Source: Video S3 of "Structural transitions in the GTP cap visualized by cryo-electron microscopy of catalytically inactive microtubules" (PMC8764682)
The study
The authors use cryo-EM and TIRF microscopy on microtubules built from purified recombinant human tubulin whose catalytic glutamate in alpha-tubulin is mutated (E254A or E254N), so that GTP is not hydrolysed. They ask what the GTP-bound lattice looks like and how end-binding (EB) proteins interact with it.

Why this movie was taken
It is part of the TIRF assays of E254N microtubules; there are no cells. Unlabelled, non-fluorescent E254N tubulin (12.5 µM, with GTP, 30 °C) grows from surface-attached, GMPCPP-stabilised porcine brain seeds labelled with CF640R (magenta). mGFP-EB3 (green) reports where and how much EB3 is bound; the mutant lattice itself is visible only through it. The three stacked panels are single microtubules from separate experiments: top 5 nM, middle 20 nM, bottom 40 nM mGFP-EB3. Printed clock is min:sec, 00:00 to 20:00, about 20 s between movie frames. A scale bar is drawn; its length is not given in the text available.

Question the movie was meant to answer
How is EB3 distributed along each growing E254N microtubule, and does that distribution change over time?

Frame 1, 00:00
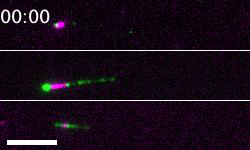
Purified tubulin is polymerising from stabilised seeds here, with EB3 binding the new lattice. In wild-type microtubules, tubulin adds with GTP and hydrolyses it soon after incorporation, leaving a short GTP cap on a GDP lattice. EB proteins bind between protofilaments and sense the lattice's nucleotide-dependent conformation, so they normally form a comet that trails the growing end. E254N tubulin cannot hydrolyse GTP, so the whole extension should stay cap-like. The experiment asks whether EB3 then coats it evenly, or whether lattice conformation, which other structural work shows EBs can alter, varies along one chemically uniform polymer.

Growth is already under way at 20 and 40 nM. At 20 nM, EB3 marks a long extension as separate patches rather than a comet or an even coat, perhaps because occupancy is low or because the lattice has local differences. A very bright accumulation sits at the seed's other end, either a short, densely decorated extension or an EB3 cluster. At 40 nM, EB3 covers both sides of the seed more continuously, fading toward the tip of the longer arm, which is probably the plus end. At 5 nM a small EB3 spot sits at one seed end and a very faint patch lies a short way beyond the other; any undecorated E254N lattice would be invisible, so absence of signal does not show absence of growth.

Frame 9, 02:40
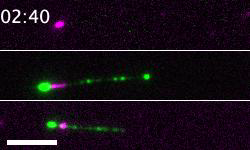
EB3 is starting to concentrate on particular stretches of E254N lattice rather than coating it evenly. At 40 nM, the short arm beside the seed stayed dimly decorated until about 01:20. From 01:40 a bright focus formed at its outer end and grew mainly outward, by about 0.4 µm on an arm only about 1 µm long, leaving a dim stretch next to the seed. Part of the lattice that brightened had been dim at 00:40, so some existing lattice probably gained affinity for EB3 without hydrolysis, although bloom blurs how much. This also favours reading the 20 nM accumulation, now larger and elongated along the axis, as a densely decorated short arm, though an attached EB3 cluster remains possible. One guess is cooperativity: earlier structures of EB3-decorated microtubules all show a compacted lattice [PMC11893814], so bound EB3 could make neighbouring sites more favourable.

Both long arms kept growing by similar amounts, about 1.2 µm per minute, with low, shifting EB3 patches; at 40 nM the tip brightened and faded from frame to frame. At 20 nM a bright focus appeared at the tip only at 02:40, too recent to call lasting. At 5 nM, fleeting spots beyond the seed suggest an otherwise invisible extension with sparse, transient EB3 binding.

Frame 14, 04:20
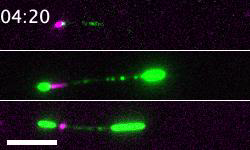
Both long arms have switched, near their tips, into a state that binds far more EB3. At 20 nM the 02:40 tip focus proves to be the start of a lasting zone; at 40 nM a focus appears at 03:00. These are not comets: each front advances with the growing end while its rear does not follow, bordering sparsely decorated lattice of the same nucleotide chemistry.

At 40 nM the rear moved back over lattice that had been dim, first in a step by 03:20 and then more gradually, about 0.8 µm in all. Existing lattice therefore seems to convert while just over half of the zone is newly built; bloom may account for part of the first step. At 20 nM the rear moved back only slightly as the zone brightened, then held. Probably EB3 and a favoured lattice conformation stabilise each other, and incoming tubulin adopts the state of the end. An altered tip structure or EB3 co-assembling with tubulin could also contribute. Bloom exaggerates the zones' width and blurs the 20 nM rear.

The bright 40 nM short arm lengthened outward, while its 20 nM counterpart barely changed. At 5 nM EB3 spots recur along one line, supporting a hidden extension, with no switch yet.

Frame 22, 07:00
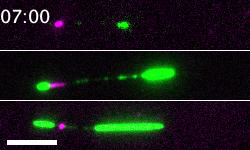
At 40 nM, existing E254N lattice keeps converting to the high-EB3 state, with the boundary creeping toward the seed at about 0.6 µm per minute. The seed stays put as the sparse stretch beside it shrinks, and nearly half of the zone's gain is at the rear, too much for bloom. Tip growth slows markedly after about 05:00 while rear spreading stays fairly steady, so the two are separable. This favours neighbour-to-neighbour spread, in which bound EB3 probably helps adjacent tubulin adopt the favoured conformation. Extra tubulin or a second microtubule assembling alongside cannot be excluded.

At 20 nM the rear holds while the tip advances about half as far, so that zone still grows mainly by new assembly. Its tip too has slowed, from about 1.2 µm per minute before the switch to about 0.35 now. Tip growth thus falls soon after the switch in both, which may mean the new state alters the growing end, though gradual loss of free tubulin could also slow it. Lower EB3 may make conversion rarer, but this is one microtubule per condition.

At 5 nM a flickering focus recurs progressively farther out from about 05:20, and is compact and bright by 07:00, probably at the hidden growing tip. Whether it becomes a lasting zone is unclear.

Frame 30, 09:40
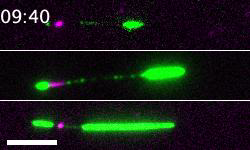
The 5 nM microtubule has now entered the EB3-rich state too. Its tip focus lengthened between 07:20 and 08:00 and has persisted, so even sparse EB3 can accompany the switch, only later. As in the other two, its tip advances more slowly after the switch. Unlike the others, its rear also shifted outward after about 08:40 while the tip advanced, leaving zone length nearly constant. This is more comet-like, without hydrolysis: probably EB3 density at the rear fell back, though less bloom could account for part of the shift. Flickering patches between seed and zone further support a hidden extension. From 08:00 an EB3 focus also recurs just beyond the seed's other end, probably marking a short arm there.

At 40 nM, inward conversion now contributes about as much new zone as tip growth. Both boundaries move fairly steadily, and the sparse lattice beside the seed has shrunk by over a third. At 20 nM the rear still holds while the tip advances.

One guess is that EB3 supply tips the boundary balance: retreat at 5 nM, stalling at 20 and spread at 40. Single microtubules cannot establish this. The bright short arms at 20 and 40 nM barely lengthened.

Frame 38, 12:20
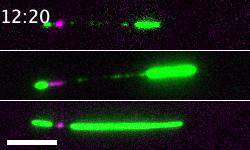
The EB3-rich state now looks reversible at 5 nM. The zone's rear has followed the tip outward while the seed stayed put, so more than half of the lattice that was bright at 09:40 now carries only faint patches. Bloom alone cannot explain a shift that large. Built lattice therefore probably loses EB3 affinity with no hydrolysis to drive it, as if sparse EB3 cannot hold the favoured conformation. The tip still outpaces the rear, so the zone lengthens modestly.

At 40 nM the opposite happens: inward conversion now adds more zone than tip growth, and over half of the remaining sparse lattice beside the seed is gone. Spreading slows somewhat toward 12:20 while tip growth picks up after 11:20, again showing that the two are separable. At 20 nM the tip advances and the tapered rear only flickers about its position.

Tip advance falls from 5 to 20 to 40 nM, but one microtubule each cannot establish a dose effect. The bright short arms stay nearly constant.

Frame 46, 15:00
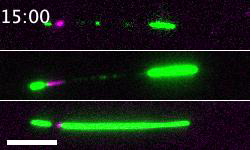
At 40 nM, the EB3-rich state has now converted essentially all the sparse E254N lattice of the long arm. The boundary crept inward until it met the seed by about 14:40, while the tip kept adding lattice. The seed differs in tubulin and nucleotide (porcine, GMPCPP); GMPCPP lattice is known to bind EBs relatively weakly [PMC11893814], so it may block further spread, but bloom over its edge hides whether EB3 enters it. The narrow dark gap beyond the seed's other side persists.

At 5 nM, rear and tip advanced by about the same distance, so zone length is almost unchanged. EB3-rich lattice is probably gained at the tip and lost behind. The zone briefly developed dim breaks near 13:20 and 14:20, and spots in its wake are transient, suggesting fluctuating EB3 occupancy.

At 20 nM, the rear still holds but the tip nearly stopped advancing after about 13:20, weakening any simple dose ranking of tip growth. Its short arm, which had barely lengthened since early on, extended outward by about 0.5 µm while the seed shifted by less than a third of that, so most of the change is probably growth at its outer end. This end elongates while the long arm's tip stalls, so the stall is not simply exhaustion of free tubulin.

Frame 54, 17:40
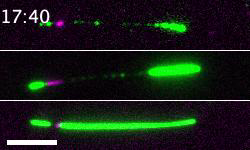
At 5 nM, the EB3-rich zone keeps moving with the growing tip without holding the lattice behind it, and it is internally unstable. It had a dim break at 16:00, which largely filled in within about 20 s and was gone by 17:00, while the tip kept advancing. Sparse EB3 probably lets local occupancy lapse and recover faster than the zone is lost. By 17:40 the rear has become a ragged taper, too variable to measure any retreat over these last frames. Fleeting spots recur across the lattice behind it. Beyond the seed's other side, by contrast, EB3 is now bright in almost every frame and reaches farther out than before, so a short arm there is probably becoming EB3-rich too.

At 40 nM, with the long arm converted, nearly all new EB3-rich lattice comes from tip growth. EB3 signal now overlaps the seed's near side, up to about its middle, either bloom or some binding to GMPCPP lattice, but the boundary has not crossed it.

At 20 nM, the rear holds and the tip barely advances. Its short arm has stopped lengthening, and EB3 signal at its base beside the seed has dimmed, leaving a narrow gap, probably from local EB3 loss or less bloom.

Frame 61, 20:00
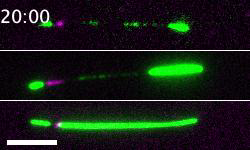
At 5 nM, the E254N lattice keeps slipping out of the EB3-rich state behind the growing tip. The zone's ragged taper was lost by 18:00, its rear then held until about 19:00 and moved outward again, while the tip gained only about 0.3 µm, leaving the zone shorter. The final step back is no larger than earlier flicker, but the overall shift supports loss of EB3 affinity without hydrolysis. The tip has slowed to about a third of its recent speed or less. EB3 spots still come and go in the wake, so that lattice is probably intact but sparsely occupied, whereas the short arm on the seed's other side stays brightly marked in nearly every frame.

At 20 nM, the tip made a small advance between about 18:20 and 19:20 while the rear stayed fixed, so the earlier near-stop was a slowdown rather than the end of growth. At 40 nM, the tip creeps forward and EB3 signal over the near half of the seed strengthens, but it does not reach the far side, where the dark gap remains. The bright short arms at 20 and 40 nM are unchanged.

By the end, lattice unable to hydrolyse GTP is EB3-rich in a short tip zone, a longer terminal zone or almost everywhere, respectively. Nucleotide alone therefore does not set EB3 binding; probably EB3 and lattice conformation stabilise each other, although one microtubule per concentration cannot prove dose dependence.

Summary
Purified E254N tubulin, which cannot hydrolyse GTP, grew from stabilised seeds while EB3 reported local differences in lattice affinity. At 00:00 EB3 was mostly patchy or modest on the visible extensions, except for a bright accumulation at one seed end at 20 nM. The 40 nM short arm brightened from its outer end from 01:40. EB3-rich zones then arose near the long-arm tips at about 02:40 (20 nM), 03:00 (40 nM) and 06:40–08:00 (5 nM). A short arm at 5 nM was marked repeatedly from 08:00 and almost continuously by 17:00.

The zones then behaved differently. At 40 nM the zone grew at the tip and also spread back steadily over existing lattice, reaching the seed by about 14:40. At 20 nM its rear held, drifting outward only slightly, while tip growth extended it. At 5 nM its rear followed the tip, leaving sparsely occupied lattice. Probably bound EB3 and a favoured lattice conformation stabilise each other, so gain and loss at the boundary set zone length. Conformation was not measured here, and additional tubulin assembling alongside remains possible.

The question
EB3 is distributed unevenly along each E254N microtubule, and the pattern changes over time. Sparse, fluctuating patches coexist with sharply brighter zones on lattice of the same tubulin. Frames at 04:20 and 09:40 show this coexistence; 15:00 and 20:00 show the outcomes: a short moving tip zone at 5 nM, a longer terminal zone with a nearly fixed rear at 20 nM, and nearly complete coverage of the long arm at 40 nM. Later work also describes E254N microtubules as segmented into low- and high-affinity stretches [PMC11893814].

The movie answers the descriptive question clearly for these three microtubules. It does not settle how concentration matters or show the cause. The study's other movies show neighbours at one concentration behaving differently: at 40 nM one long arm stays EB3-rich while its neighbour's dims, and at 20 nM densely and sparsely decorated arms share a field. Saturation and bloom prevent reliable measurement of density within zones.

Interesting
First, the 5 nM zone loses EB3 behind the tip (09:40–12:20, 17:40–20:00). Lattice affinity may relax without hydrolysis, or newly built ends may differ structurally. I am fairly sure of the shift, less of its cause; a 40 nM arm that dims in a companion movie shows that low EB3 is not required. Label E254N tubulin, and wash EB3 in and out while tracking single EB3 dwell times.

Second, the 40 nM boundary stops within the seed's width, and a dark gap persists on the seed's other side. GMPCPP lattice, which binds EBs relatively weakly [PMC11893814], or a mismatch at the junction, may block spreading. Confidence is moderate because of bloom. Test seeds of E254N tubulin or with other nucleotides, using unsaturated exposures.

Third, all three long-arm tips slow soon after switching: by about 04:20 at 20 nM, after 05:00 at 40 nM and after 07:00 at 5 nM, with further slowing late on. EB3-rich lattice might hinder tubulin addition, or free tubulin might be depleted. The slowing is clear, the link speculative: in a companion 40 nM movie the EB3-rich long arm outgrew its dimmer neighbour for most of the recording. Replenish tubulin mid-assay, and compare label-tracked growth with and without EB3 across many microtubules.

